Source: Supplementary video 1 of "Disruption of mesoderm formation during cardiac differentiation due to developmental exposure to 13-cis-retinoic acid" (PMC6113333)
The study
The authors differentiate human pluripotent stem cells (C15-hiPSC, made from skin fibroblasts of a healthy donor, and H1-hESC) into cardiomyocytes as a monolayer, and test what the acne drug isotretinoin (13-cis-retinoic acid, INN) does when present before or during differentiation.

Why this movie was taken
It is the control culture for the C15-hiPSC line, taken through the cardiomyocyte protocol without INN, in a multiwell plate. The text places it after about day 7 of differentiation; the exact day is not given. It is a single grey transmitted-light view with no fluorescent marker or stain described. The black side bands, white round button and corner arrows look like a camera or tablet screen interface and are not part of the sample. The file has 153 frames; frame interval, playback speed, magnification and scale are not stated.

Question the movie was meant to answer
What do the cells look like and do at this stage of the protocol without the drug, and is any behaviour the same across the field or different from place to place?

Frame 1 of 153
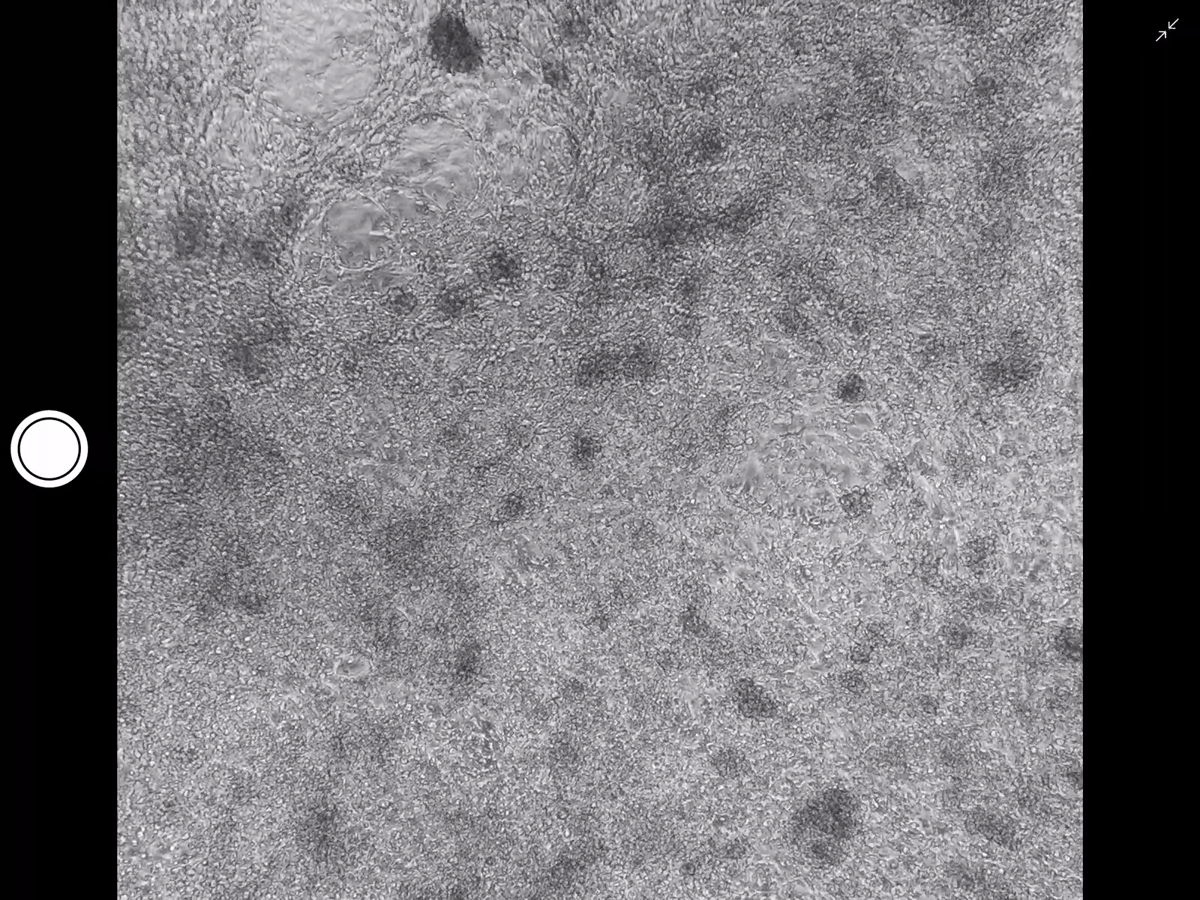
This culture is a sheet of cells from human induced pluripotent stem cells, guided as a monolayer through mesoderm toward heart muscle and, as the control, never given isotretinoin. In comparable protocols, cardiomyocytes start contracting at roughly days 7 to 10, once they have sarcomeres, calcium release and re-uptake, and spontaneously active membranes. Gap junctions then pass each depolarisation to neighbours, so a connected sheet can twitch as one, while poorly coupled patches keep their own rhythm or stay still. Retinoid signalling helps set mesodermal and cardiac fate, which is why a retinoic acid drug might disturb this course, and this well supplies the undisturbed reference.

At this moment the cells have formed a nearly confluent, tightly packed layer that is not uniform. Dense clumps and ridges, dark because thicker tissue passes less light, are scattered through it, and probably represent piled-up cells, with some dead material possible. Near one corner the packed cells border smooth, thin areas of flat cells or sparsely covered substrate, and a looser, flatter patch lies within the sheet. These differences may reflect mixed cardiac and non-cardiac cells, but without a marker, identity is a guess. A single frame cannot show contraction; rhythmic, recoiling displacement in later frames would.

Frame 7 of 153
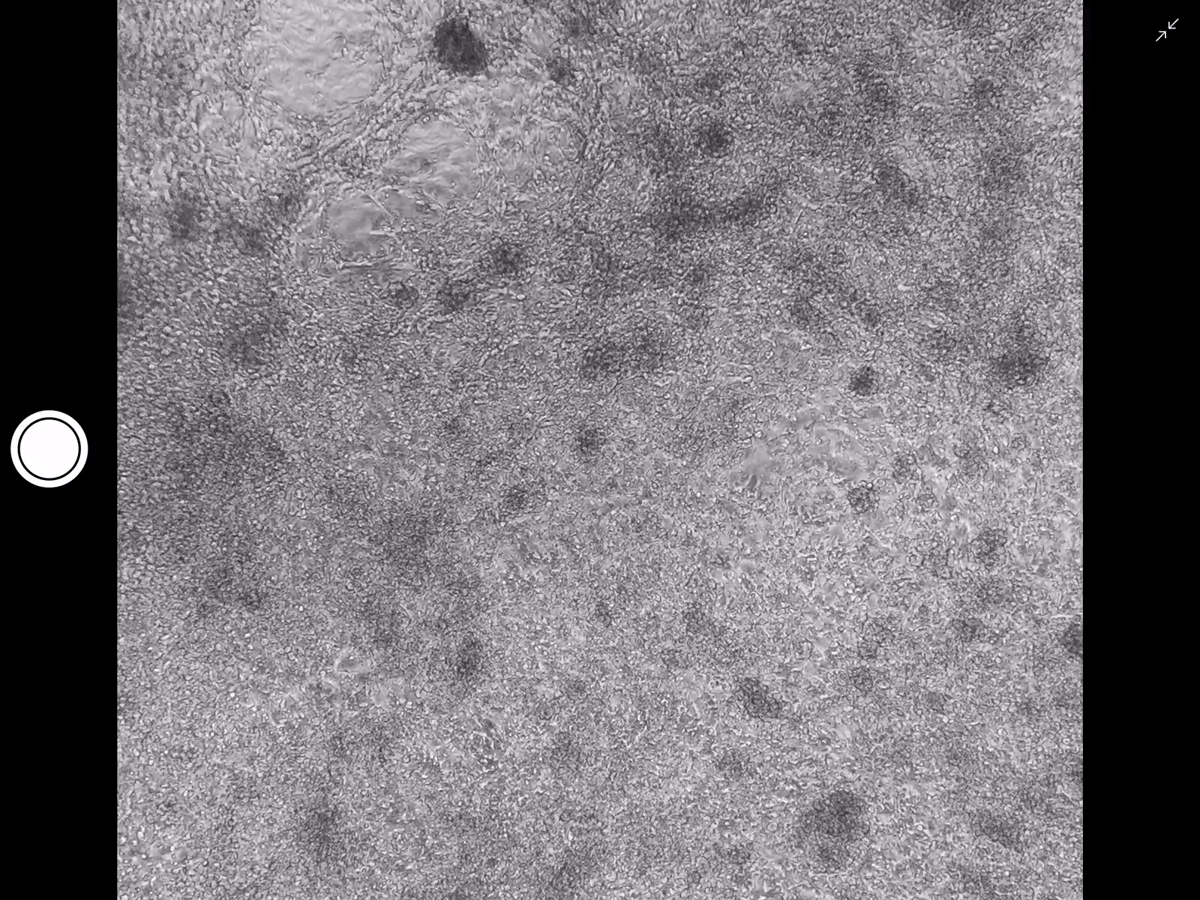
The sheet is deforming under internal force, with most of it letting go while one part still gathers, and heart-type contraction is the likely cause. Regions move by different amounts and in different directions while the smooth flat areas stay put, which rules out movement of the plate or camera. The large dense clump beside the thin area moves into the sheet until about frame 4, then turns back. The tissue facing it moves toward it throughout, so the strip between them shortens by about 3%. In the corner beyond the looser inner patch, tissue loses roughly 5% of its area.

Elsewhere the sheet spreads. Central tissue regains about 4% of its area, and cells at the looser patch travel furthest, away from the centre. The view therefore seems to open late in a twitch, with regions letting go at different times. In cardiomyocytes generally, released calcium lets myosin pull on actin and junctions pass the tension on, so moving neighbours need not be contracting themselves. Slow cell migration would not shift whole regions together like this, but only repetition would confirm beating.

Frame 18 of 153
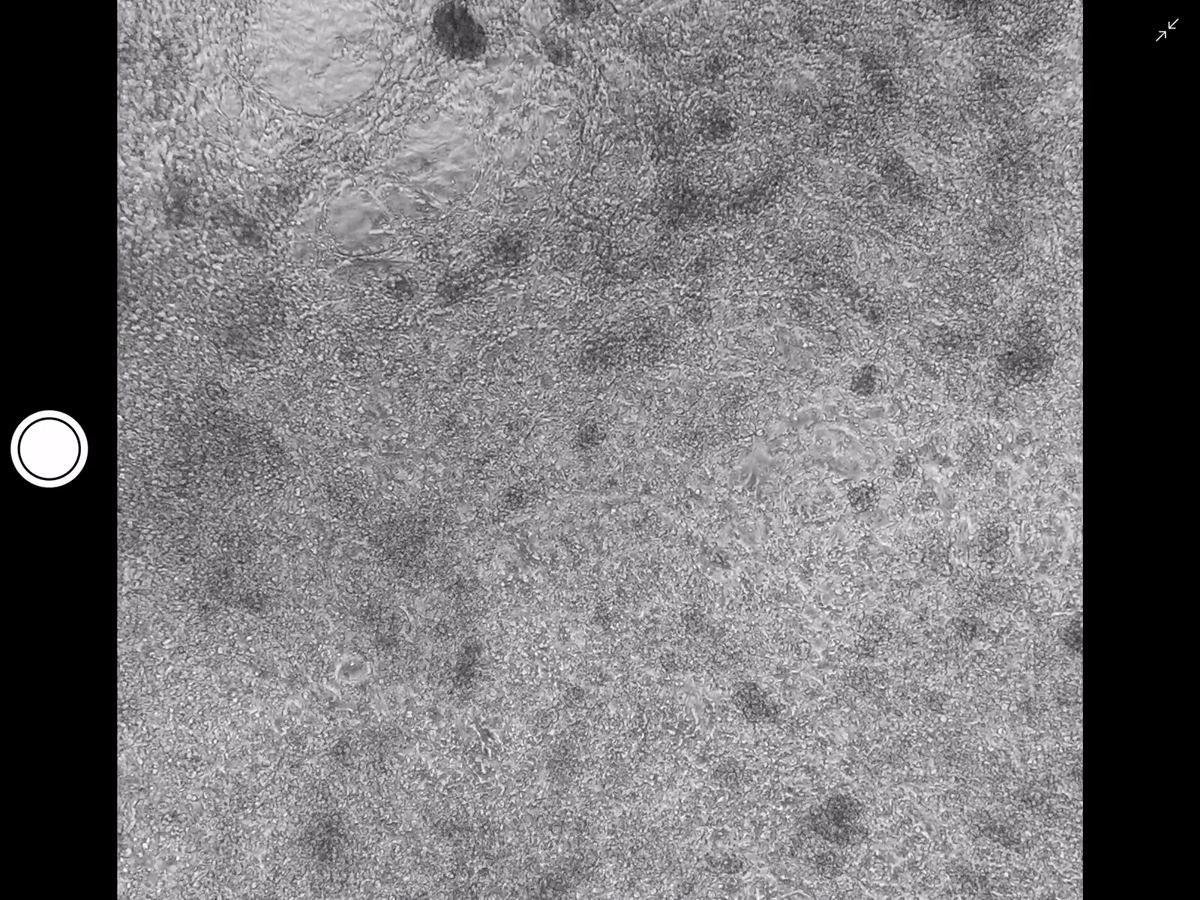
The sheet now relaxes, which completes one contraction and recoil and makes heart-type beating much more likely than it was. The large clump beside the thin area moves back out, and packed cells near the flat pockets regain about 6% of their area. The strip between the large clump and the facing tissue lengthens by only about 1%, because both sides recoil together. Cells beside the looser inner patch have almost finished moving.

The recoil is fast up to about frame 11, then slows, and most of the sheet is nearly still by frame 14. Relaxation followed by rest is what a heartbeat would give: in cardiomyocytes generally, calcium is pumped back into the sarcoplasmic reticulum and out of the cell, myosin lets go of actin, and stretched cells, junctions and matrix spring back.

The rest is not shared by the whole sheet. Along the far edge, opposite the thin area, cells begin to be drawn toward that edge and by frame 18 have lost about 4% of their area, so a new contraction is probably starting there, at or just outside the view.

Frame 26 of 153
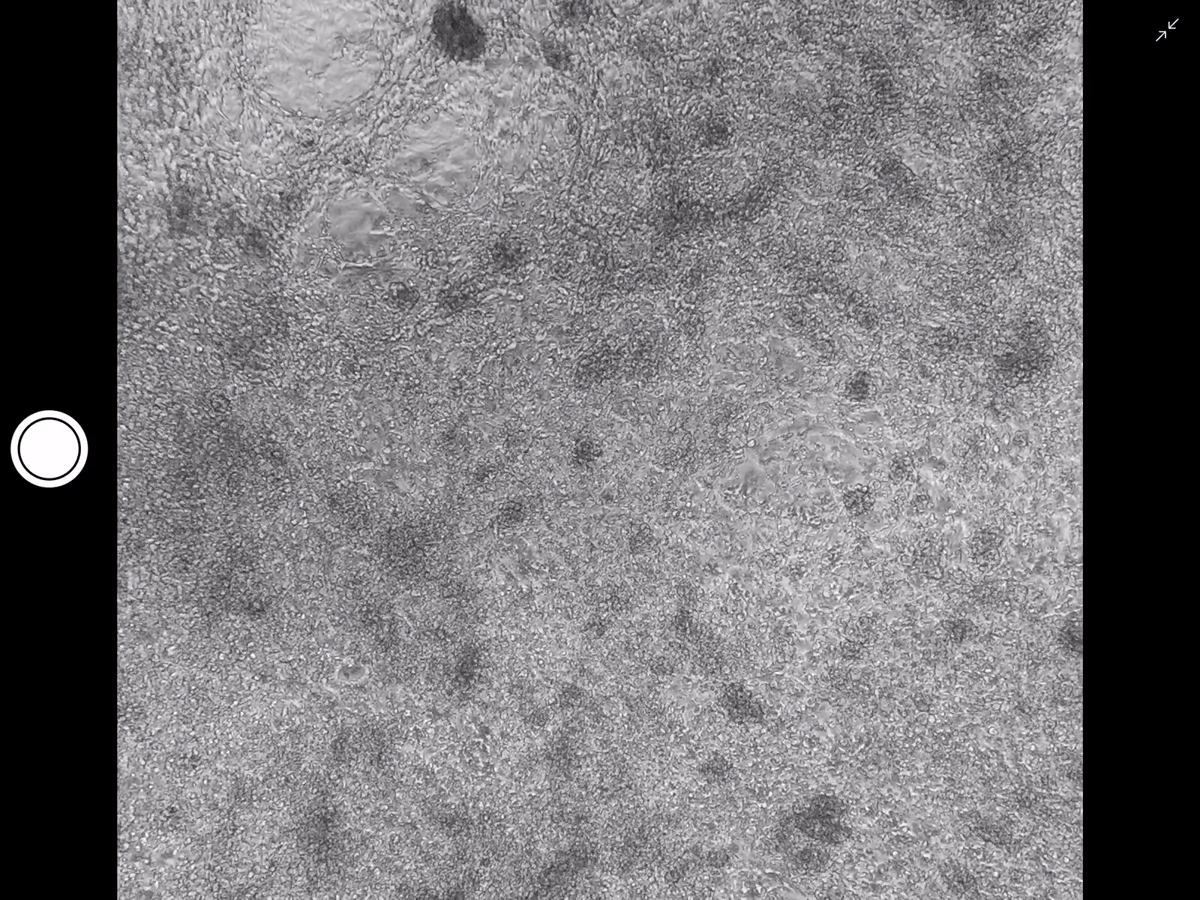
A new contraction now spreads through the sheet from its far edge, opposite the thin area, so beating looks more likely and a simultaneous sheet-wide twitch does not. Clumps near that edge shift inward quickly between about frames 18 and 22, then start back, while central clumps start later and are still travelling at frame 26. The two groups come about 6% closer and a darker ridge gathers between them, as expected where cells shorten and thicken. Central tissue loses roughly 9% of its area, and the dense flank takes part too, its lower half shrinking by about 7%.

Ahead of this band the tissue is stretched before it contracts. The strip between the large clump and the tissue facing it lengthens by about 4%, as do cells near the dense ridge, while the large clump itself stays still. Contraction arriving in neighbouring regions in turn fits excitation passed from cardiomyocyte to cardiomyocyte, although a mechanical pull, stretch activation or several pacemaking sites cannot be told apart from it without a calcium or voltage signal.

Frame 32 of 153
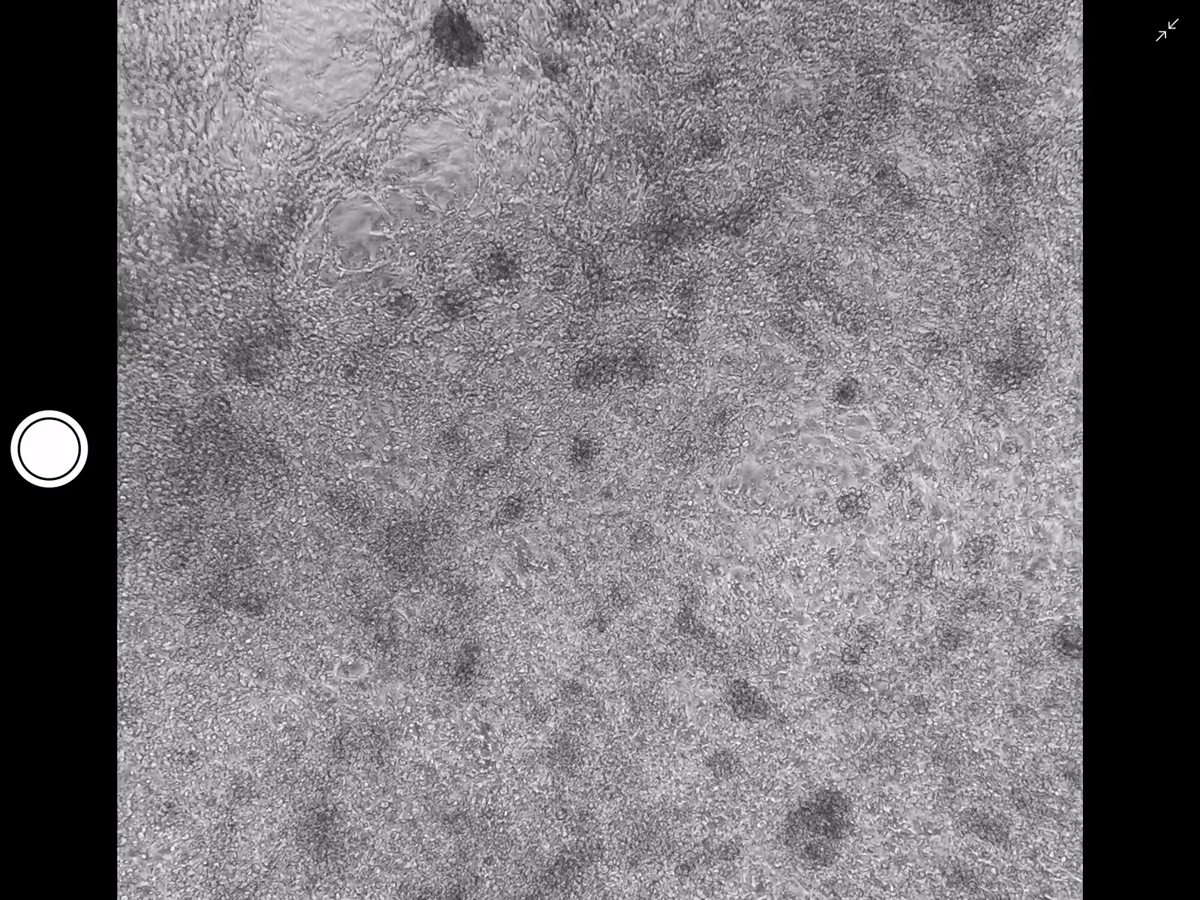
The contraction has now reached the sheet's thin-area side, where packed cells beside the flat pockets shorten as the tissue behind them begins to recoil. From around frame 27 their clumps travel steadily toward the dense tissue deeper in the sheet. Two clumps there close on each other by about 6%, the tissue around them loses roughly 10% of its area, and it darkens, probably because bunching cells thicken. Such local compaction points to active shortening more than to stretch.

The front is a curved band rather than a point. Cells around the looser inner patch are drawn toward the centre at the same time, and tissue on the far side of that patch nearer the starting edge shortens as well. The strip beside the large clump lengthens slightly further and is still being pulled.

Behind the band, clumps near the far edge and in the dense flank have turned back, and the centre is past its peak. The order from far edge to middle to thin side fits excitation spreading through coupled cardiomyocytes, with delayed mechanical pull still possible.

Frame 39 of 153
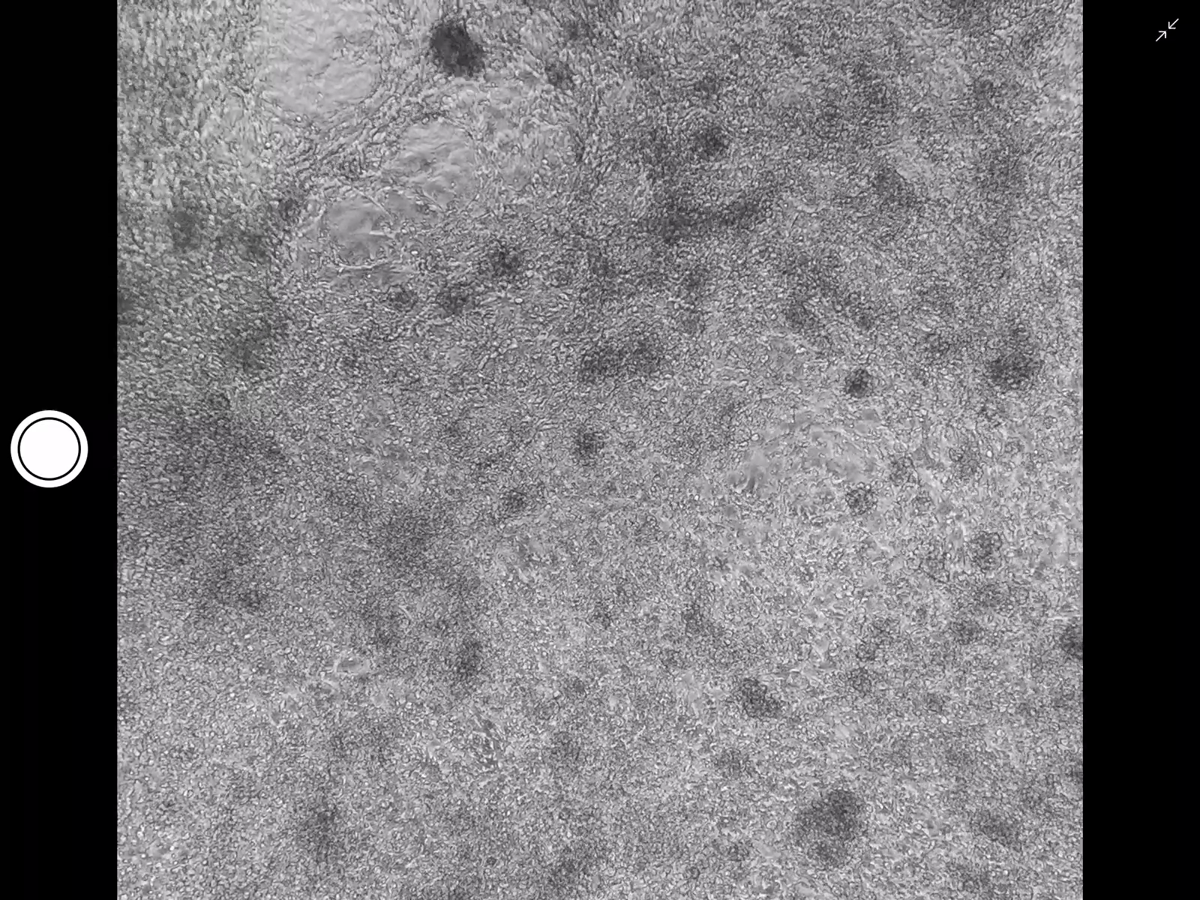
The same contraction now reaches its last regions, the strip beside the large clump and the corner beyond the looser inner patch, while most of the sheet behind it relaxes. The large clump moves into the sheet by more than in any earlier step and the facing tissue already recoils toward it, so the stretched strip shortens by about 6%. Much of this is probably release of stretch, since the strip ends only about 1% shorter than at rest.

Beyond the patch, a dense clump moves inward until about frame 36 and darkens, and the tissue between it and the patch closes by about 9%, from stretched to shorter than at rest, which favours active cardiomyocyte shortening there. Cells at the patch and the central clumps travel back outward, as expected if they are relaxing and yielding to the late pull.

This is the arrangement seen in the first frames, about 35 frames earlier, so that opening view was the tail of a previous beat. One band of shortening crossing the sheet explains early and late regions without two separate contractions.

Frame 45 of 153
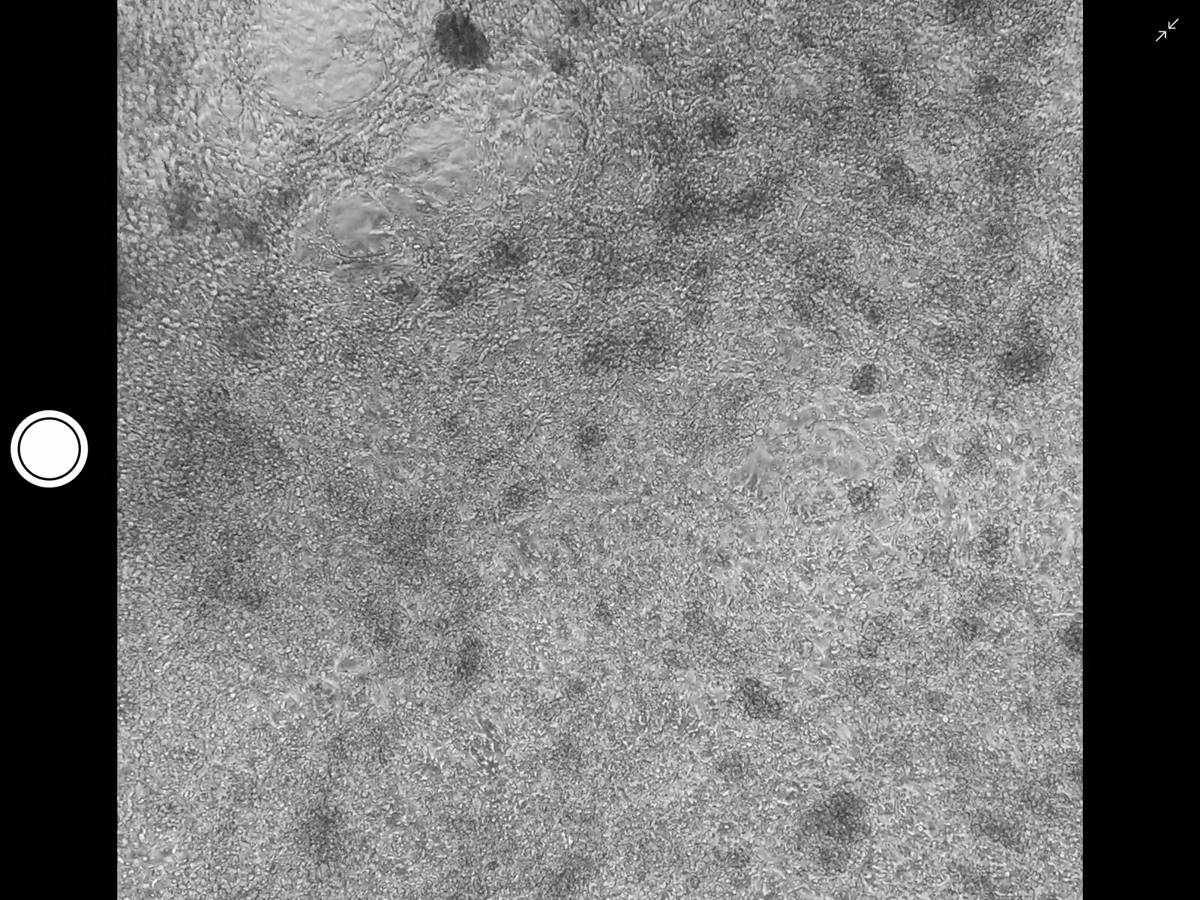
The sheet now relaxes after the contraction has crossed it, completing a second contract-and-recoil sequence, so beating cardiomyocytes are now the strongest explanation. The large clump and the central clumps move outward, toward the thin side, and the smooth flat areas stay fixed, which again rules out plate movement. Central clumps have nearly stopped by frame 45, but the large clump still has about a third of its way to go.

Relaxation follows the order of contraction. The centre, which shortened early, is almost back to its resting size, while the corner beyond the looser inner patch only reaches its shortest near frame 43. Between the patch and the dense clump beyond it the tissue lengthens by about 3 to 4%, and between the dense ridge and the patch by nearly 3%, as expected if cardiomyocytes there are lowering their calcium and releasing tension.

The strip beside the large clump keeps a length within 1% of rest and moves as a block, so it is mostly being carried by recoiling neighbours.

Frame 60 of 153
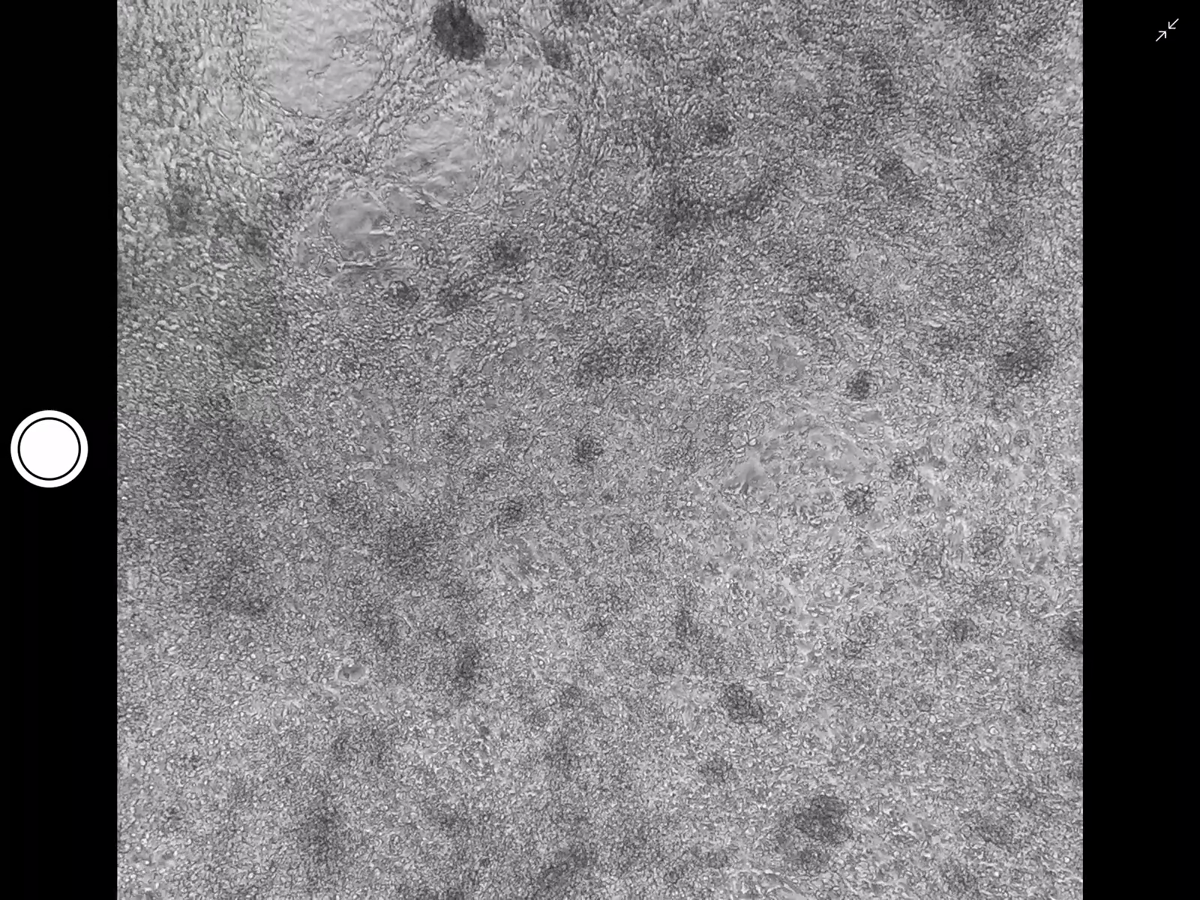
The sheet finishes relaxing, then a new contraction enters from the far edge and sweeps inward as the last one did, which makes rhythmic cardiomyocyte beating the best reading. Up to about frame 49 the large clump completes its outward recoil. The strip beside it returns to its resting length, a change of less than 1%, so it shows no special late relaxation.

From about frames 49 to 53 cells at the far edge shorten, and the band then passes through the dense flank and the central clumps by frame 60. Central and far-edge clumps come about 7% closer after being slightly stretched first, and the cells between them bunch into darker patches. Ahead of the band the strip beside the large clump is stretched again, by about 3%.

The far edge began its previous contraction near frame 15, so the beat returns after roughly 35 frames. The same entry side and the same order favour one repeating source of excitation at or beyond the far edge, although two beats are too few to settle it.

